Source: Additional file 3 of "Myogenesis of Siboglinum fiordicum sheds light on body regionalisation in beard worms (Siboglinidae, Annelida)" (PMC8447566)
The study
The authors follow the development of muscles and septa in larvae of the frenulate beard worm Siboglinum fiordicum, using confocal and electron microscopy of fixed larvae, and film live larvae to relate anatomy to motility. Adults were collected at 18–35 m depth in Norway; trochophores and metatrochophores were taken out of female tubes in the lab.

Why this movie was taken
It is one of a set of recordings of live larvae at successive stages (trochophore, early metatrochophore, late metatrochophore, competent larva). This one shows the late metatrochophore, a stage reaching about 700 µm in length. The printed label reads "late metatrochophora, muscle contractions". The larva is untreated and unstained, so colours are natural and there is no marker. It was filmed through a stereomicroscope with a smartphone on an adapter, in a single view with sediment grains. The larva is not marked; the elongated pinkish body near the centre is presumably it. Frame interval, playback speed and scale are not stated.

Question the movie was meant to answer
How does a larva of this stage move, and does its body change shape, and if so where along its length?

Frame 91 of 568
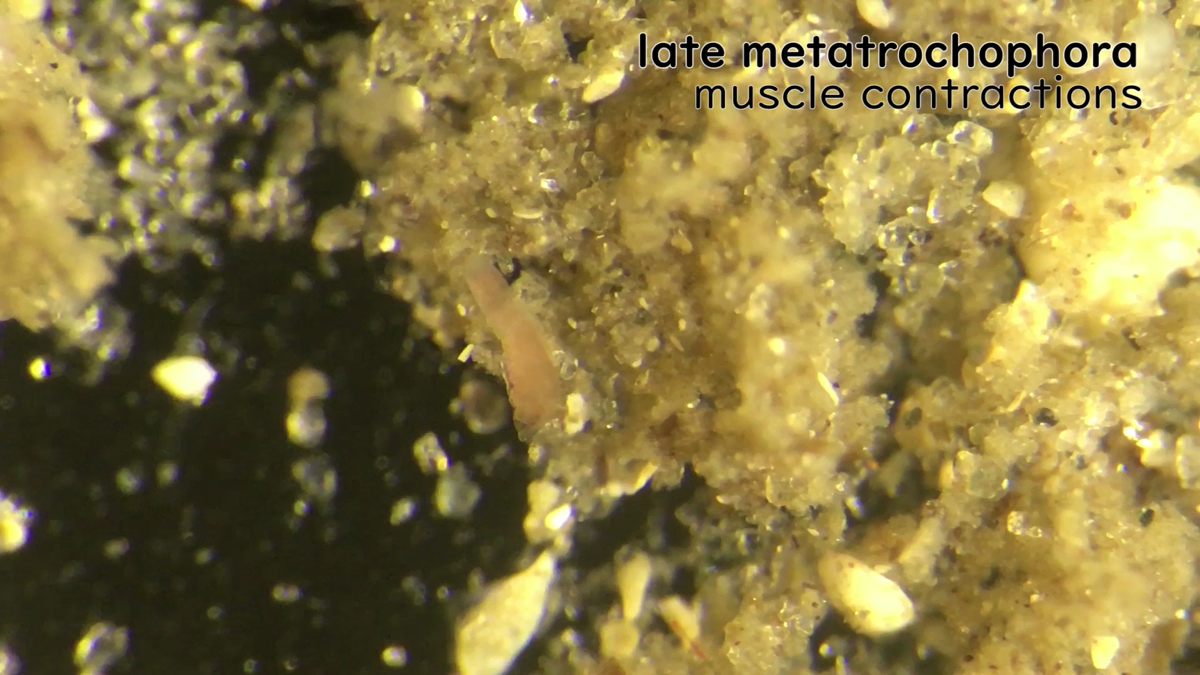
This is a late metatrochophore of *Siboglinum fiordicum*, an annelid larva brooded in its mother's tube and probably still living on yolk, which would suit its opaque, pinkish body; even competent larvae of this species keep gut cells packed with yolk (PMC9613708). At earlier stages, siboglinid larvae are driven mainly by ciliary bands; by now a muscular body wall can also move this one. Longitudinal and circular body-wall muscles and a muscular first septum are described for larvae of this species before they become competent (PMC9613708). Longitudinal fibres shorten the body, or bend it when one side contracts; circular fibres narrow it, and internal pressure can turn that squeeze into elongation. If the septum already separates anterior and posterior regions here, the two may not deform alike. The movie asks which regions change shape and whether this moves the larva.

Here the larva lies extended and nearly straight against sediment, which could give it purchase. One end is slender, and the body broadens along its length into a stouter region that ends in a small translucent tip. That profile could reflect regional anatomy, a local circular contraction, or both; only a width that changes over time would show active muscle. Neither ciliary bands nor chaetae are resolved, so I cannot yet say which end is the head or whether the larva is moving.

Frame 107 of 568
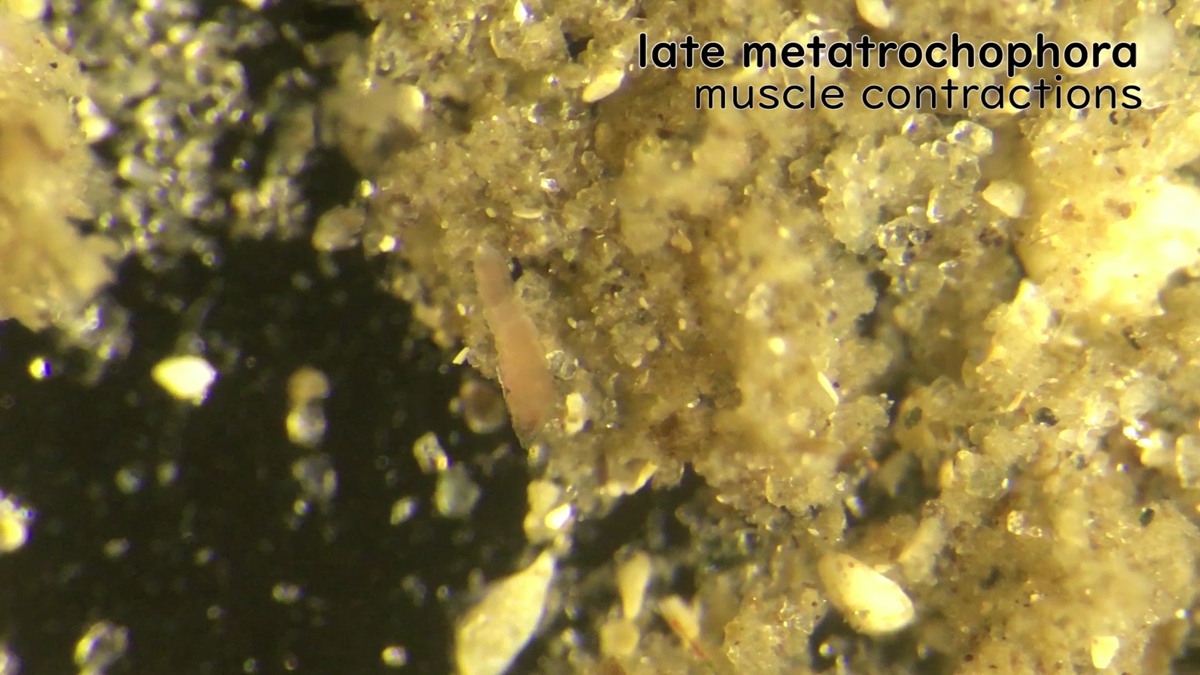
The larva is extending: its body becomes slightly longer, slimmer and straighter, and the slender end pushes further along the sediment while the stout end shifts little. Slimming while lengthening is what circular muscle would produce by squeezing a body of nearly constant volume, with the longitudinal strands relaxing. Release of an earlier longitudinal contraction, with elastic recoil, could look much the same. The slight bend near mid-body has also gone, which suggests that tension between the two sides has evened out.

The stout region narrows visibly, so part of its earlier width was a contraction state rather than fixed anatomy. A faint transverse groove now marks its border with the slender region. This could be a regional boundary or a local muscular constriction; the septum itself is not visible. A small grain beside the body tips as the flank moves, probably pushed by it. The larva has changed shape but not clearly travelled, and its head remains unidentified.

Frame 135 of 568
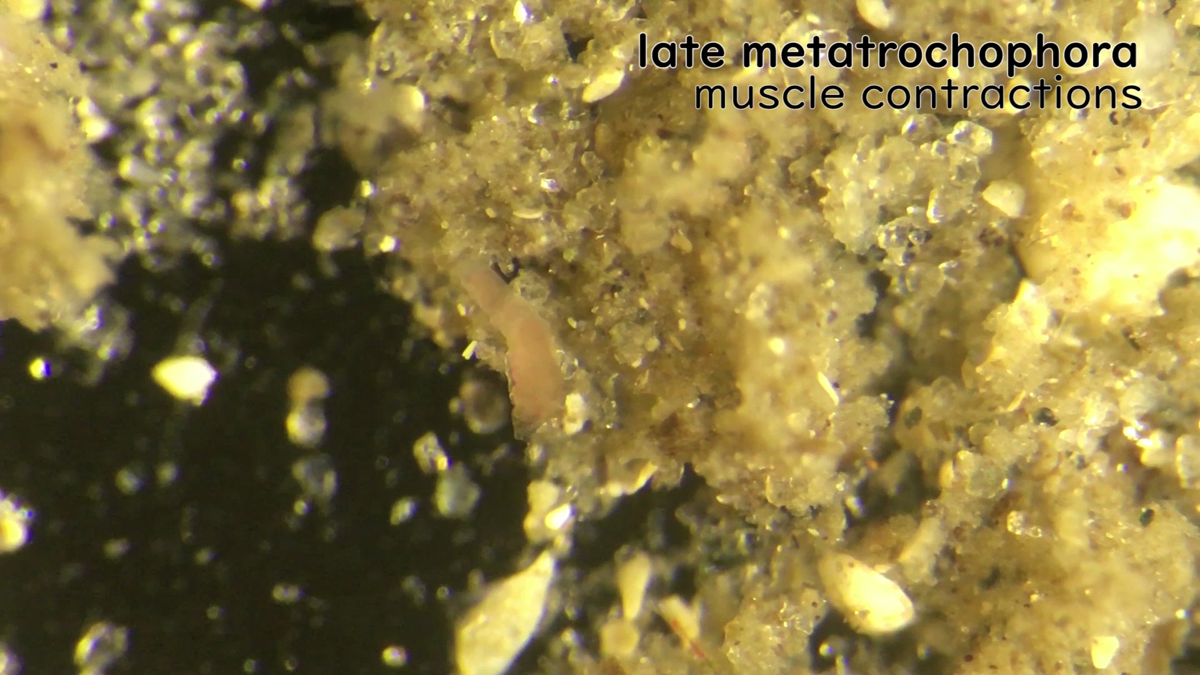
The larva holds its extended posture for most of this interval, then bends abruptly within the last few frames, timing that favours active muscle contraction over slow elastic recoil. The slender end swings toward the open water and draws back from where it lay. The body kinks near the border with the stout region, which becomes slightly shorter and thicker. Longitudinal fibres on the concave side have probably contracted more than those opposite, with some shortening along both flanks; internal pressure would then widen the stout region. The ventrolateral strand could supply this pull, but the body's orientation is unknown.

Bending near the border suggests a flexible joint between regions that stay straighter, although a grain against the convex flank could also act as a fulcrum. The small grain on the other side moves with the retreating flank, so adhesion or water flow may move it rather than the push I suggested earlier. The stout end stays roughly in place, so the larva has changed posture without clearly travelling.

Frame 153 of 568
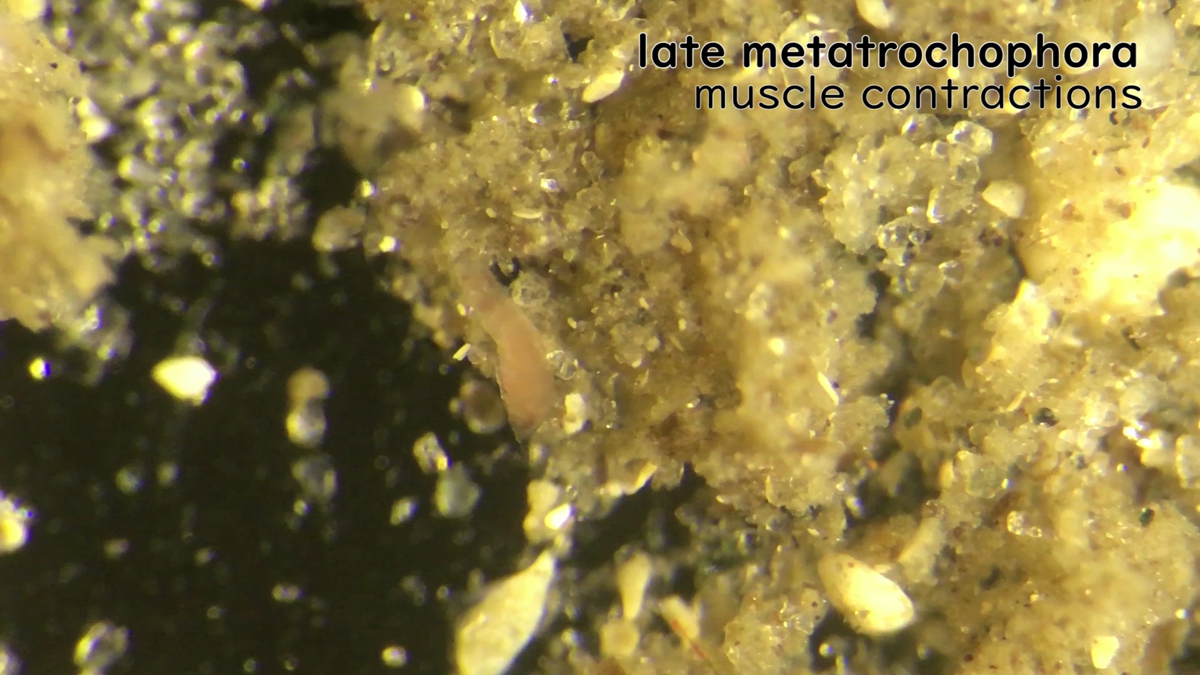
The larva first deepens its bend, holds it, and then begins to straighten towards the end of the interval. Longitudinal muscle on the concave, water-facing side probably kept pulling and then relaxed, while fibres on the opposite flank took over or the body wall recoiled. During the bend the slender end swings a little further toward the water and looks shorter, with a faint transverse crease crossing it. That region therefore deforms too, although a crease could be either a regional boundary or skin folding under compression.

As the bend opens, the slender end lengthens again but stays displaced toward the water instead of swinging back to where it lay before. It is the mid-body that swings away from the sediment, starting to uncover a grain at its flank, so the larva unbends by moving its middle. The stout region becomes slimmer and its end more tapered, consistent with circular muscle squeezing, though a slight roll could also change its outline. The small grain on the water side tips outward with the advancing flank, which restores pushing as a plausible cause. The larva has bent and partly recovered with little net travel.

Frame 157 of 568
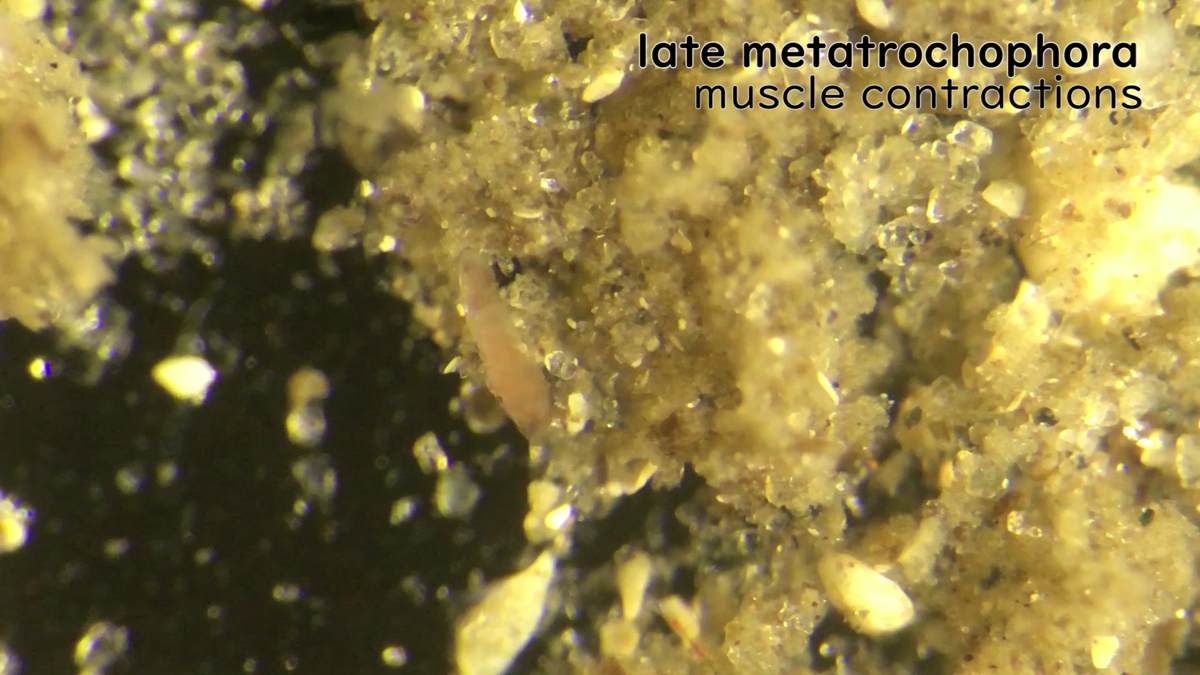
The larva finishes straightening: its mid-body bulges further toward the water while the tapered tip of the stout end swings slightly back toward the sediment, removing the remaining curve. Longitudinal muscle has probably evened its pull between the two flanks, either because the fibres that made the bend relaxed or because their opponents contracted. The body gains little length and the stout region stays about as wide, so this step looks more like unbending than a strong circular squeeze. The small grain beside the advancing flank is pushed outward and tips further.

The transverse line across the slender region becomes clearer as the curve disappears. That weakens my suggestion of skin folded by bending and favours a lasting regional boundary or a ring of local constriction, although a slight roll could also bring it into view. Tiny projections show on the water-facing flank of the stout region, but they could be adhering debris as easily as larval structures. The larva has again changed posture with little net travel.

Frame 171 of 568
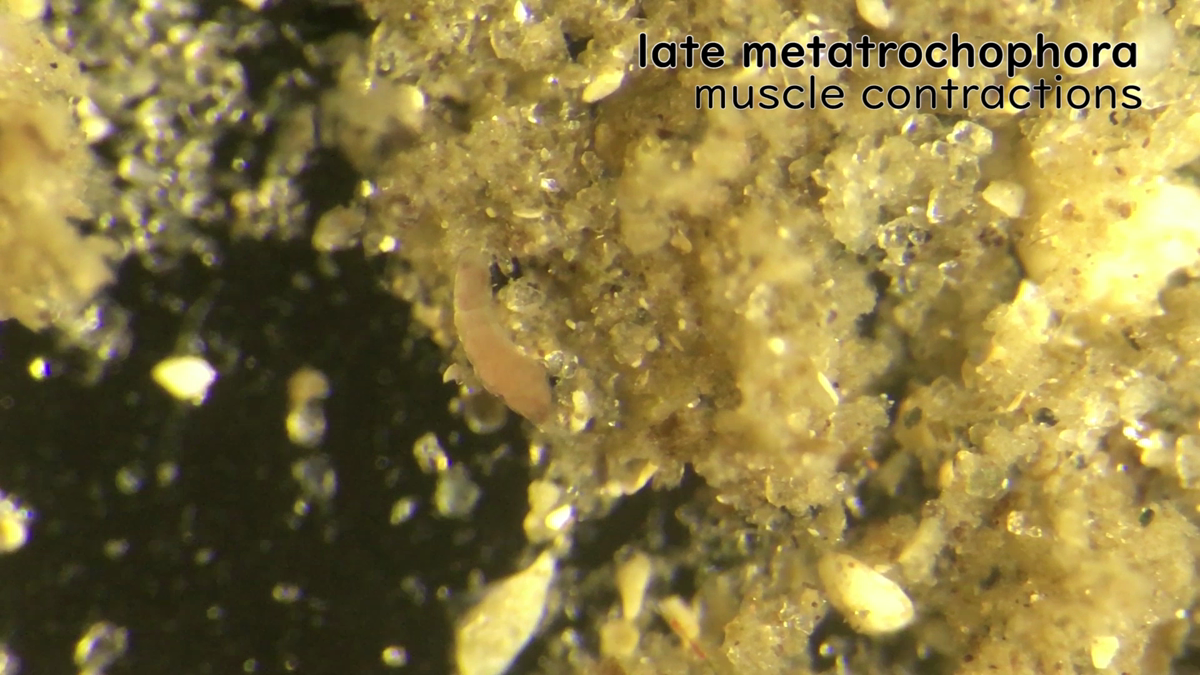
The larva bends past straight into the opposite curve, now concave toward the sediment, which indicates that longitudinal muscle on the sediment-facing flank is actively pulling while the water-facing side yields. Elastic recoil should mainly restore the resting shape, so this overshoot suggests that the preceding straightening was also partly muscular. Most of the curve forms in the first half of the interval and is then largely held, as sustained contraction, or a body braced against grains, would allow.

The mid-body bows toward the water, the stout end swings toward the sediment and its tip draws back slightly, while the slender tip barely shifts. Slight overall shortening fits net longitudinal contraction, though some could be tilt. The transverse line across the slender region survives this reversed bend and lies beyond the main curve, strengthening the case for a lasting regional boundary over a compression fold. The larva has still not clearly travelled.

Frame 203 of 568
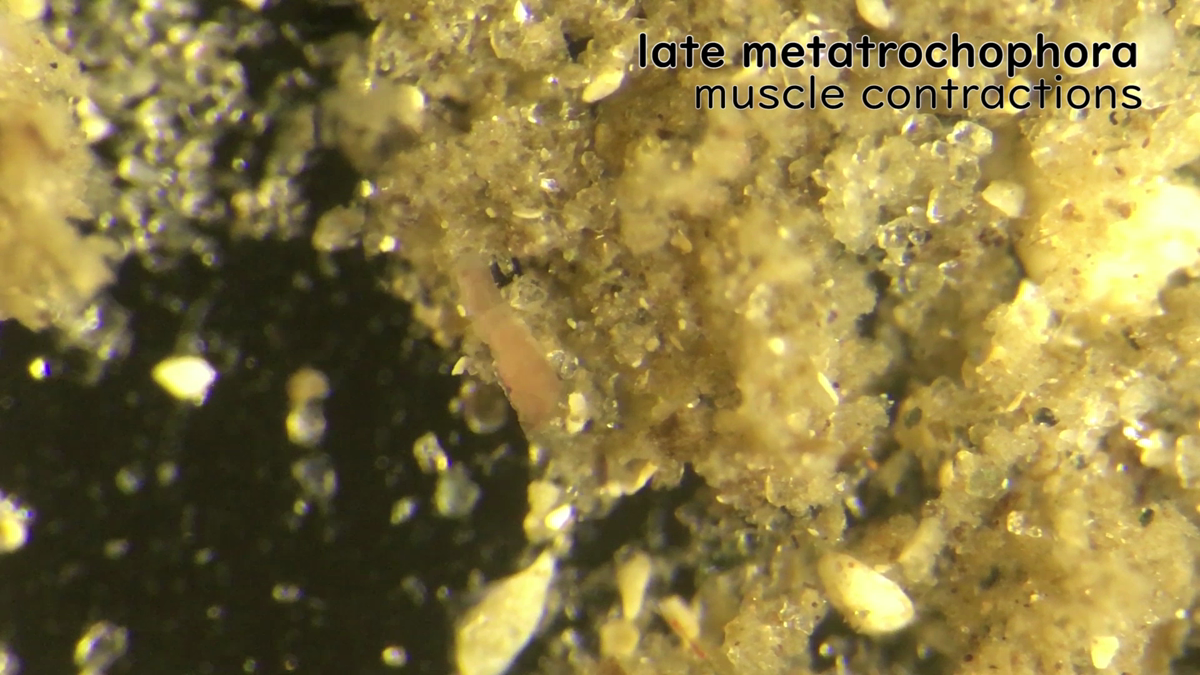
The larva sustains its curve toward the sediment for most of this interval, slightly deepening then easing it, before straightening abruptly within the last few frames. Longitudinal muscle on the sediment-facing flank probably kept up its pull and then let go while the opposite flank contracted. Recoil alone could also straighten the body, and since it stops near straight this time, the speed is the main hint of active muscle.

The mid-body swings back toward the sediment and the stout tip turns toward the water, while the slender tip stays nearly in place, perhaps lodged among grains. The small water-side grain follows the retreating flank, so adhesion or water drag probably acts on it besides pushing. The slender region narrows beyond the transverse line, making a step in width there, whereas the stout region remains broad. This suggests that the two regions can deform differently, although a roll could also change the outline. Net travel is still slight.

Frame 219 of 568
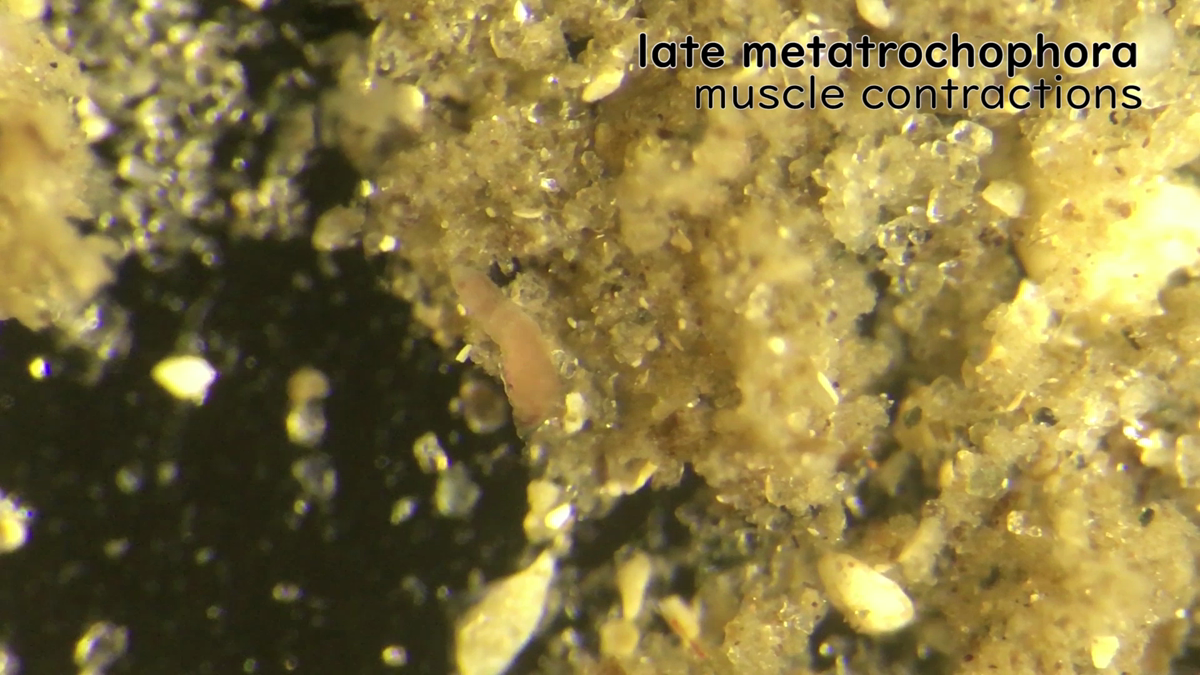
The larva bends toward the water again, building the curve in steps rather than in one snap. Longitudinal muscle on the water-facing flank has probably pulled harder than its counterpart. This follows the straightening without a clear pause, so that straightening may have been the start of this active swing as well as release of the old curve.

The slender end moves first, drawing back slightly and toward the water, and becomes blunter and thicker. This suggests that longitudinal fibres shorten it while circular muscle yields, although a small tilt could add to the effect. The stout end then swings toward the water and the mid-body curves against the sediment. Because the slender tip retreats freely, my suggestion that it was lodged among grains looks weaker.

The bend again centres near the border between slender and stout regions, supporting a flexible joint there. The stout end remains near its earlier place, so the larva alternates sides without clearly travelling.

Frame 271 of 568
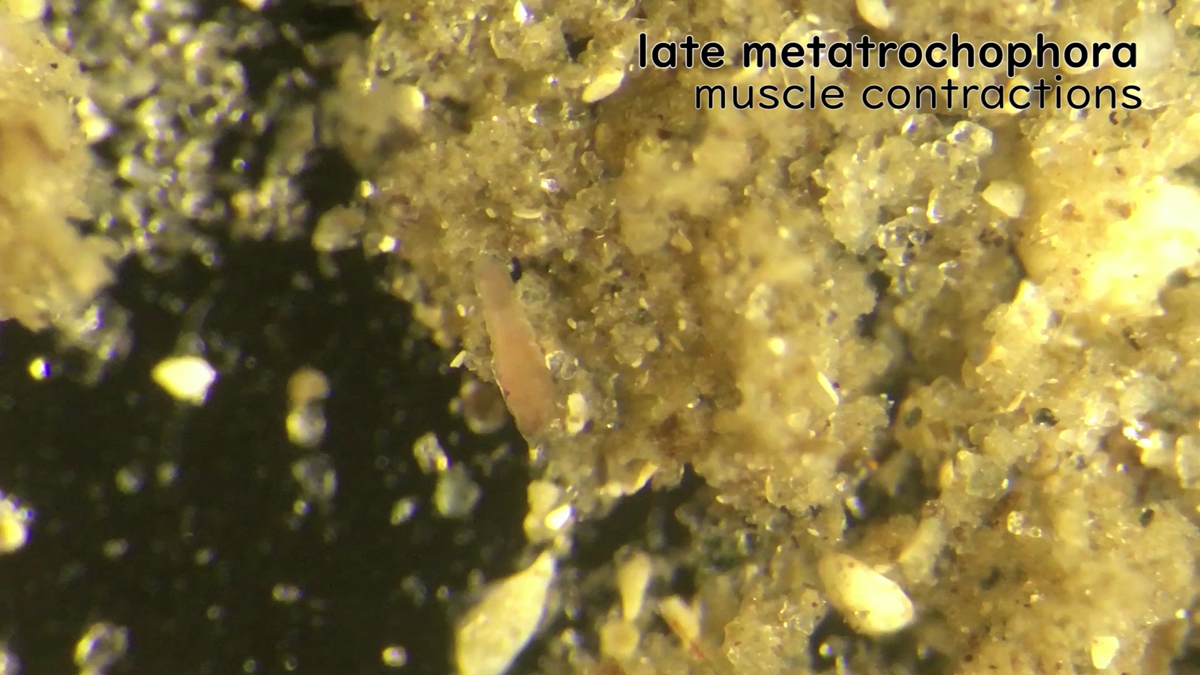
The larva first deepens its water-facing bend, then holds it near its peak for much of the interval before easing it and straightening quickly at the end. Longitudinal muscle on the concave flank probably keeps up its pull and then relaxes. The quick finish suggests that fibres on the opposite side helped, though recoil remains possible.

The stout end draws out before the body unbends: while the bend is still held, its translucent tip, pulled in at the deepest bend, reaches out again and tapers. Lengthening at a held bend cannot be a by-product of straightening. It fits circular muscle squeezing a nearly constant volume, or longitudinal fibres of the stout region relaxing while those at the bend keep pulling.

During the final straightening the slender tip swings toward the sediment, over part of a gap between grains, while the mid-body moves toward the water and exposes the grain at its flank. The straightened flank by the sediment looks finely scalloped, perhaps body-wall wrinkles left by the contraction. Small dark marks on the water-facing flank of the stout region move with the body, so they are attached to it, whether pigment, chaetae or debris. Net travel is still slight.

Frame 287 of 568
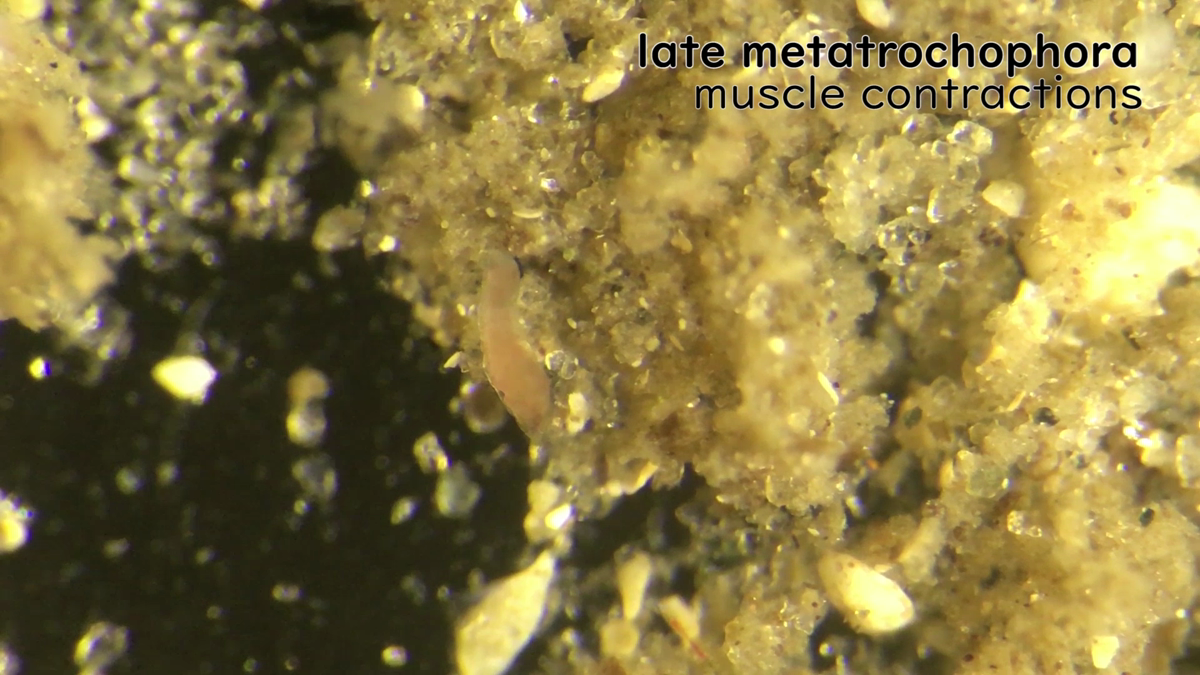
The larva carries its swing past straight into a curve concave toward the sediment, so longitudinal muscle on that flank is probably pulling actively. As in the earlier reversal, this overshoot suggests that the preceding straightening was partly muscular rather than just recoil. Most of the curve forms early in the interval; the larva then largely holds it while the slender tip hooks a little further.

The slender end sweeps across the gap between grains and nearly covers it, the mid-body bows toward the water, and the stout tip barely moves. The small water-side grain tips outward again, consistent with being pushed. Curvature now also lies within the slender region, so bending is not confined to the flexible joint I proposed. The sediment-facing flank looks smoother although it is now concave, which weakens my reading of its scallops as contraction wrinkles, unless a roll has hidden them. The slender tip is paler than the rest, perhaps because it holds less yolk. Net travel remains slight.

